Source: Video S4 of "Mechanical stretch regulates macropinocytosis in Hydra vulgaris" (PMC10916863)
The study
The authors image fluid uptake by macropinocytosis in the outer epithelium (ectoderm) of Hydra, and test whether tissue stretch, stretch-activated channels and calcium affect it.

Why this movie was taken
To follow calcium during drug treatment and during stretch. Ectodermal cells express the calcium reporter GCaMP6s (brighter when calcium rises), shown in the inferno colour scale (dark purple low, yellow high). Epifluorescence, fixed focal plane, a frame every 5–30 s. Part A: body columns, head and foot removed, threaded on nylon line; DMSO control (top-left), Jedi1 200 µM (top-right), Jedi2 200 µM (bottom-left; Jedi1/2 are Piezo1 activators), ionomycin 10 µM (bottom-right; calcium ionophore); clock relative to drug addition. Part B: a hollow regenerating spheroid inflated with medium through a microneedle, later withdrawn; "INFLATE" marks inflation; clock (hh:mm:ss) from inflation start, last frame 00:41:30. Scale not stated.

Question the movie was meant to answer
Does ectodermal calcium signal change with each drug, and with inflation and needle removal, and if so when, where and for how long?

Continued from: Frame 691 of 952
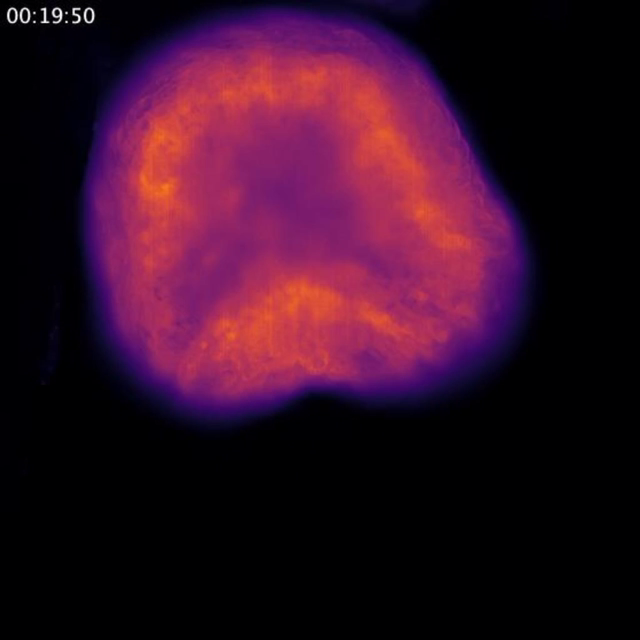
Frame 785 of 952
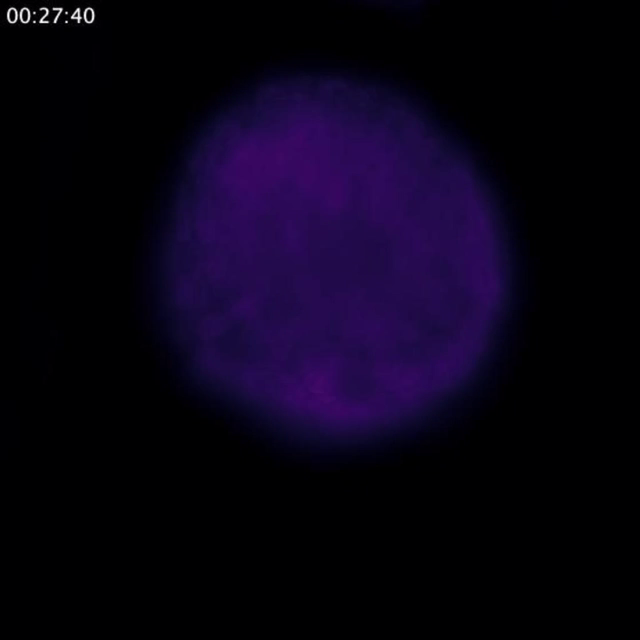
The ectoderm leaves its pulsing phase and rests for almost eight minutes. GCaMP6s has fallen from the 19:50 burst to near resting level by 21:00, then declines slowly, and no sheet-wide rise occurs up to 27:40. At the earlier two-minute spacing three or four pulses would have been due, so the rhythm has truly paused. Pulses may need a certain wall tension or pacemaker drive that has dropped, or the long burst may have left the tissue refractory.

The notched lower margin flattens by 21:00 and is rounded by 25:00, consistent with muscle relaxing once calcium is cleared. A patch there stays raised through 23:40, then fades unevenly. It outlasts the fold, so bunched tissue alone is a weaker explanation; local leak or slow extrusion of calcium is probable. The spheroid drifts off the wall beside it at about 22:10–22:30 without any calcium response, so simply losing that contact does not excite the sheet.

The spheroid also becomes smaller. Its outline holds fairly steady from 21:00 to 21:40, shrinks markedly by 24:00 and is smallest at 27:40, about a fifth below its resting size before the burst. Fluid loss is possible, and would ease stretch, but a dim, softening edge exaggerates the change. The slow late dimming may include bleaching or defocus.

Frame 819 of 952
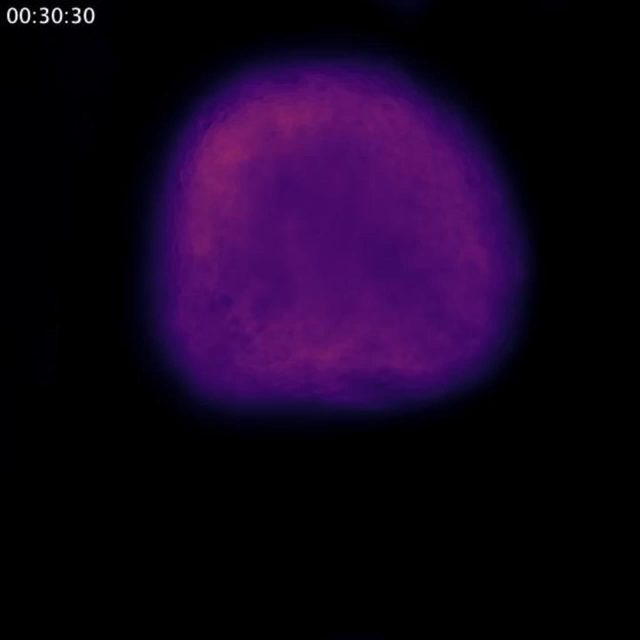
The ectoderm resumes pulsing after its long rest, with two sheet-wide calcium rises 2 minutes 40 seconds apart. GCaMP6s jumps within 10 seconds at 27:50, is mostly down by 28:10 and at resting level from 29:00 to 30:20, then jumps again across the whole sheet by 30:30. The two peaks are similar, the first slightly higher, and both are about half as bright as the pulses at 17:30 and 19:40. Weaker drive, less stretch or fewer calcium entries per pulse could explain the smaller size.

Muscle contraction again accompanies calcium, and follows it. At 27:50 calcium peaks while the outline is still rounded; by 28:10 calcium has mostly gone and the lower margin is indented. At 30:30, again at the peak, the margin is merely flattened. Tension therefore lags calcium by some 10–20 seconds. The spheroid rounds out between the pulses, so no obvious fluid loss accompanies them.

These pulses also show that the reporter remains responsive, so the preceding dimness was mainly low calcium rather than bleaching. With no renewed inflation marked, an intrinsic rhythm that pauses and restarts remains more likely than a fresh stretch response.

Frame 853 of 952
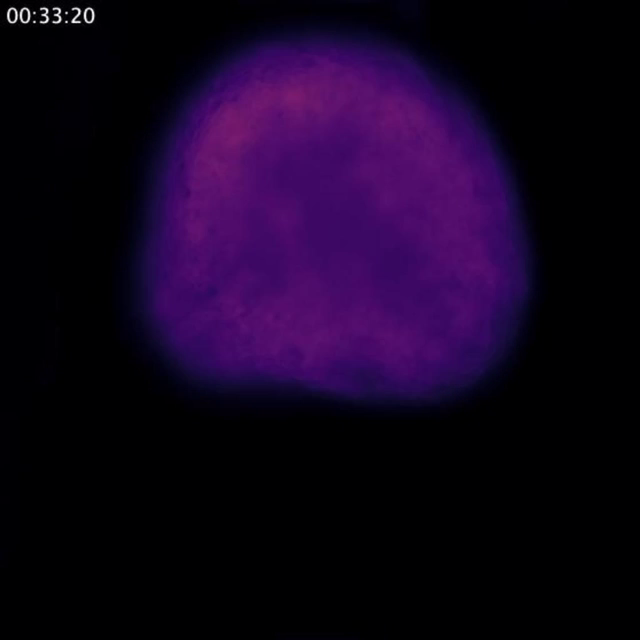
The ectoderm completes one whole-sheet pulse, rests, then fires another. GCaMP6s is mostly down by 31:00 and close to resting level by 31:20, stays low through 33:10, and is up again across the sheet at 33:20. The two peaks are 2 minutes 50 seconds apart, close to the preceding interval but longer than the two minutes or less of the first pulse series. The renewed rhythm is therefore slower, as a spontaneous oscillator or easing residual stretch might produce. The new pulse is also slightly weaker.

Contraction again outlasts calcium: the lower margin is still indented at 31:00, with GCaMP6s already low, and only rounds out by 32:00. At 33:20 it is notched again while calcium is high, so this pulse was probably caught a little later in its cycle than the one at 30:30.

Both pulses are brightest along the same flank arc, which is also slightly brighter at rest. More reporter or more wall in the light path there probably explains this better than a fixed pacemaker site. The re-expansion between pulses shows no obvious lasting fluid loss.

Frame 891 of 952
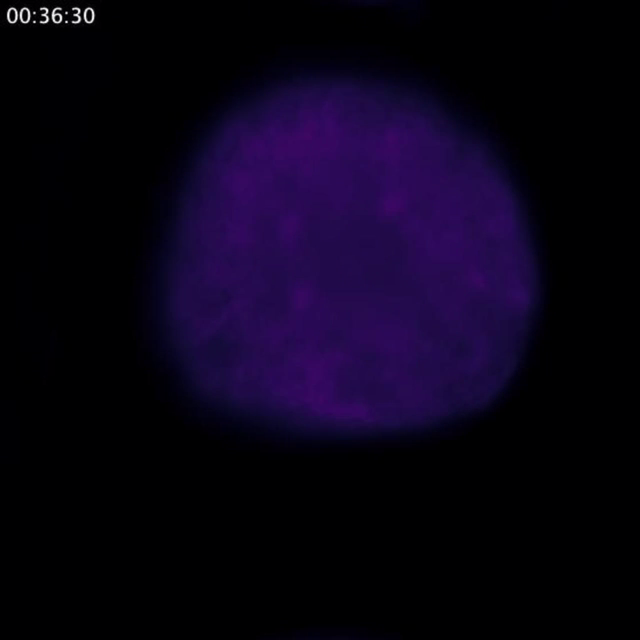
The ectoderm clears its latest whole-sheet pulse and then stays quiet for longer than in recent cycles. GCaMP6s is much lower by 33:50 and near resting level by 34:20, then remains low through 36:30. That is over three minutes since calcium was last seen high, and no weaker pulse occurs in between. This supports a slowing or irregular rhythm, perhaps as residual stretch eases or the pacemaker drive weakens.

The lower margin is still notched at 33:50, after most of the calcium has gone, and bulges outward by 34:20, so muscle again relaxes after calcium falls. The spheroid also shifts, and its slight apparent shrinkage is hard to separate from a dimmer edge.

Against the quiet sheet, one small spot on the facing surface persists from 34:20, and a fainter one appears by 36:30. These are probably single cells or small groups whose calcium does not recruit their neighbours.

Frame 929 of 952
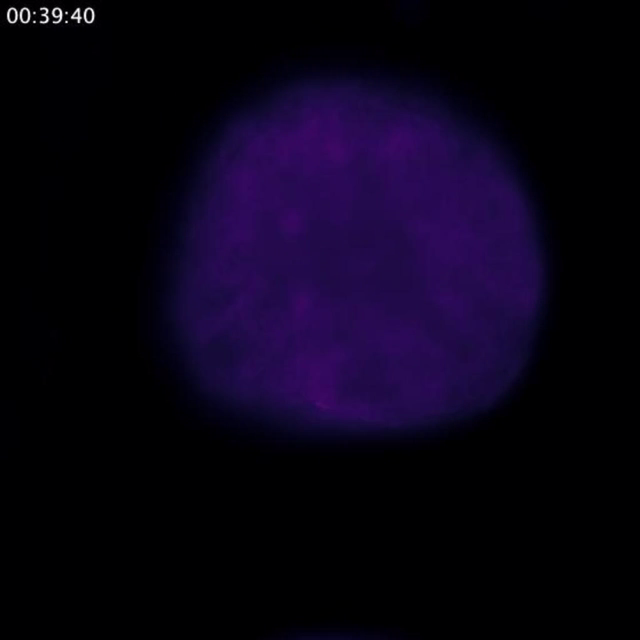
The ectoderm breaks its quiet spell with one more whole-sheet calcium pulse, then rests again. GCaMP6s jumps nearly everywhere between 36:30 and 36:40, most along the usual flank arc, to about the same height as the previous pulse. It is mostly down at 37:00 and near resting level by 37:40. The lower margin is only slightly indented at 36:40, more deeply by 37:00 as calcium falls, and the spheroid is displaced; both recover by 37:40. Muscle tension again lags calcium.

The pulse comes 3 minutes 20 seconds after the last one, and no further pulse occurs through 39:40. The rhythm has therefore lengthened slightly rather than stopped, while pulse size holds steady. Easing residual stretch or pacemaker drive could set the pace without changing how strongly coupled cells fire. The similar outline before and after argues against lasting fluid loss.

Of the small facing-surface spots, the brightest at 36:30 fades after the pulse, while two fainter ones persist. These could be single cells with slightly raised calcium or simply more reporter.

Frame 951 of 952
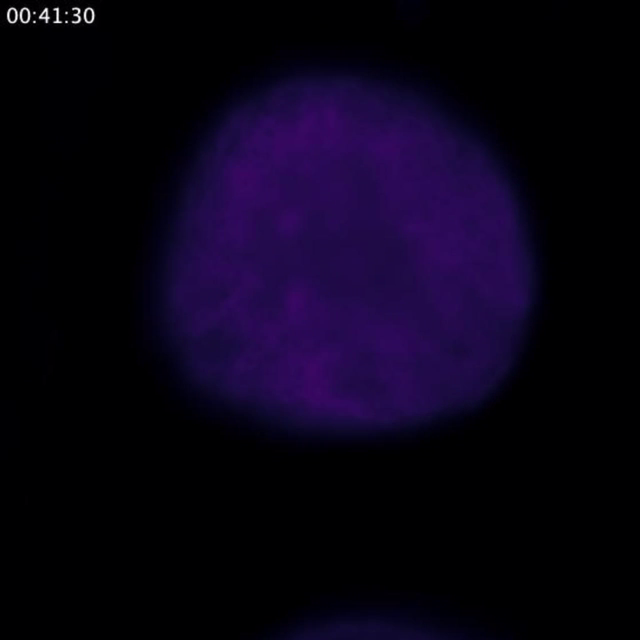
The ectoderm fires another modest whole-sheet calcium pulse and ends the recording at rest. GCaMP6s jumps nearly everywhere between 39:40 and 39:50, is already partly down at 40:00, nears resting level by 40:40 and stays low through 41:30. The rise takes 10 seconds or less and the fall about half a minute, as expected if coupled cells fire together and pumps then clear the calcium.

Muscle contraction again accompanies it: the spheroid shifts, its lower margin notches, and the notch is still present at 40:10 but gone by 40:40. The outline largely recovers, so no obvious fluid loss follows.

This pulse comes 3 minutes 10 seconds after the last and matches it in height. The rhythm has therefore settled at about three minutes rather than continuing to lengthen. The two facing-surface spots keep their places through the pulse, which favours stable differences in reporter or resting calcium.

In part B, inflation is thus accompanied by a regional and then sheet-wide calcium rise. A second burst spreads from one flank just after the inflation mark ends and the spheroid jumps, probably the needle's withdrawal. Calcium is low again by about 5:00, apart from a local flare, and from 13:40 the sheet fires intermittent contraction pulses.

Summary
Hydra's ectoderm acts as an excitable muscle sheet: calcium rises in groups of cells or throughout the tissue, probably shared through gap junctions, and usually accompanies contraction.

In part A, cut ends and passing flares were bright before drug in several columns, including the future control, then mostly settled, although the Jedi2 column stayed active. Ionomycin raised calcium across its column within 15 seconds, with shortening. Jedi1 was strong from 4:45 to about 10:00, and again from 19:45, peaking at 21:45. Jedi2 started at the cuts at about 9:15 and filled nearly the whole column at 11:45–12:45. Both had largely subsided by 25:15, with weaker activity persisting, including a moderate Jedi2 flare near 38:30. After drug addition, DMSO stayed dark apart from slight late brightening at one cut.

In part B, a small patch brightened at 0:10, a flank response grew until 2:00 as the spheroid enlarged, and the sheet saturated by 2:30. At 2:50, after the inflation mark ended and the spheroid jumped, calcium was moderate except for one bright flank patch. From there a second burst covered nearly the whole sheet by 3:10, lasted to 3:30 and was mostly cleared by 5:00. A local flare lasted until about 10:40. Brief sheet-wide pulses came at 13:40, 15:50, 17:30 and 19:20–19:40. After almost eight quiet minutes, smaller ones came at 27:50, 30:30, 33:20, 36:40 and 39:50. Each deformed the tissue reversibly. The tissue ended quiet at 41:30.

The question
The movie answers this mostly. Ionomycin is clearest: an immediate, column-wide rise, still well above baseline late in part A (frames 241–421). Jedi1 and Jedi2 are followed by delayed, episodic rises, for Jedi2 briefly column-wide (frames 245–421). The quiet DMSO column supports a drug effect, but each condition is one column, and Jedi2 was already active. Inflation is accompanied by a regional, then sheet-wide rise over about two and a half minutes (frames 453–483). This timing fits stretch, but the first patch precedes the inflation mark and clear enlargement, so needle injury is not excluded, and nothing shows that Piezo1 carries the calcium. Needle removal most likely falls between 2:40 and 2:50, when the mark is gone, the spheroid jumps and turns, and its neighbour leaves the view (frames 485–487). A second sheet-wide burst follows at once and clears within about two minutes. The needle itself is not visible, so this is an inference. Macropinocytosis is not visible here.

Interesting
First, whole-sheet pulses come in two series, about two minutes apart and then about three, separated by almost eight quiet minutes. The later pulses are smaller, and contraction lags and outlasts calcium by 10–20 seconds. I am confident of this timing. The cause is open: intact polyps contract 7–10 times per hour under nerve control (PMC3882753), less often than the pulses within each series here, so residual stretch or regeneration could be promoting them. Uninflated spheroids, gap-junction block and nerve-free Hydra would help separate these.

Second, inflation produces a graded regional rise before an abrupt sheet-wide burst, and the next burst spreads from one flank over about 20 seconds. This could mean that enough coupled cells must be recruited to reach a firing threshold, after which calcium propagates. I am confident of the sequence, not the mechanism. Stepped inflation with pressure recording, with and without channel or gap-junction blockers, and a mock puncture would test it.

Third, a ring-shaped patch flares, widest around 7:40, while neighbouring cells are quiet, then contracts and fades by about 10:40. It may be a closing puncture wound; the patch is clear, but its cause is a guess. Marking the needle site and adding a membrane-damage dye would test this.

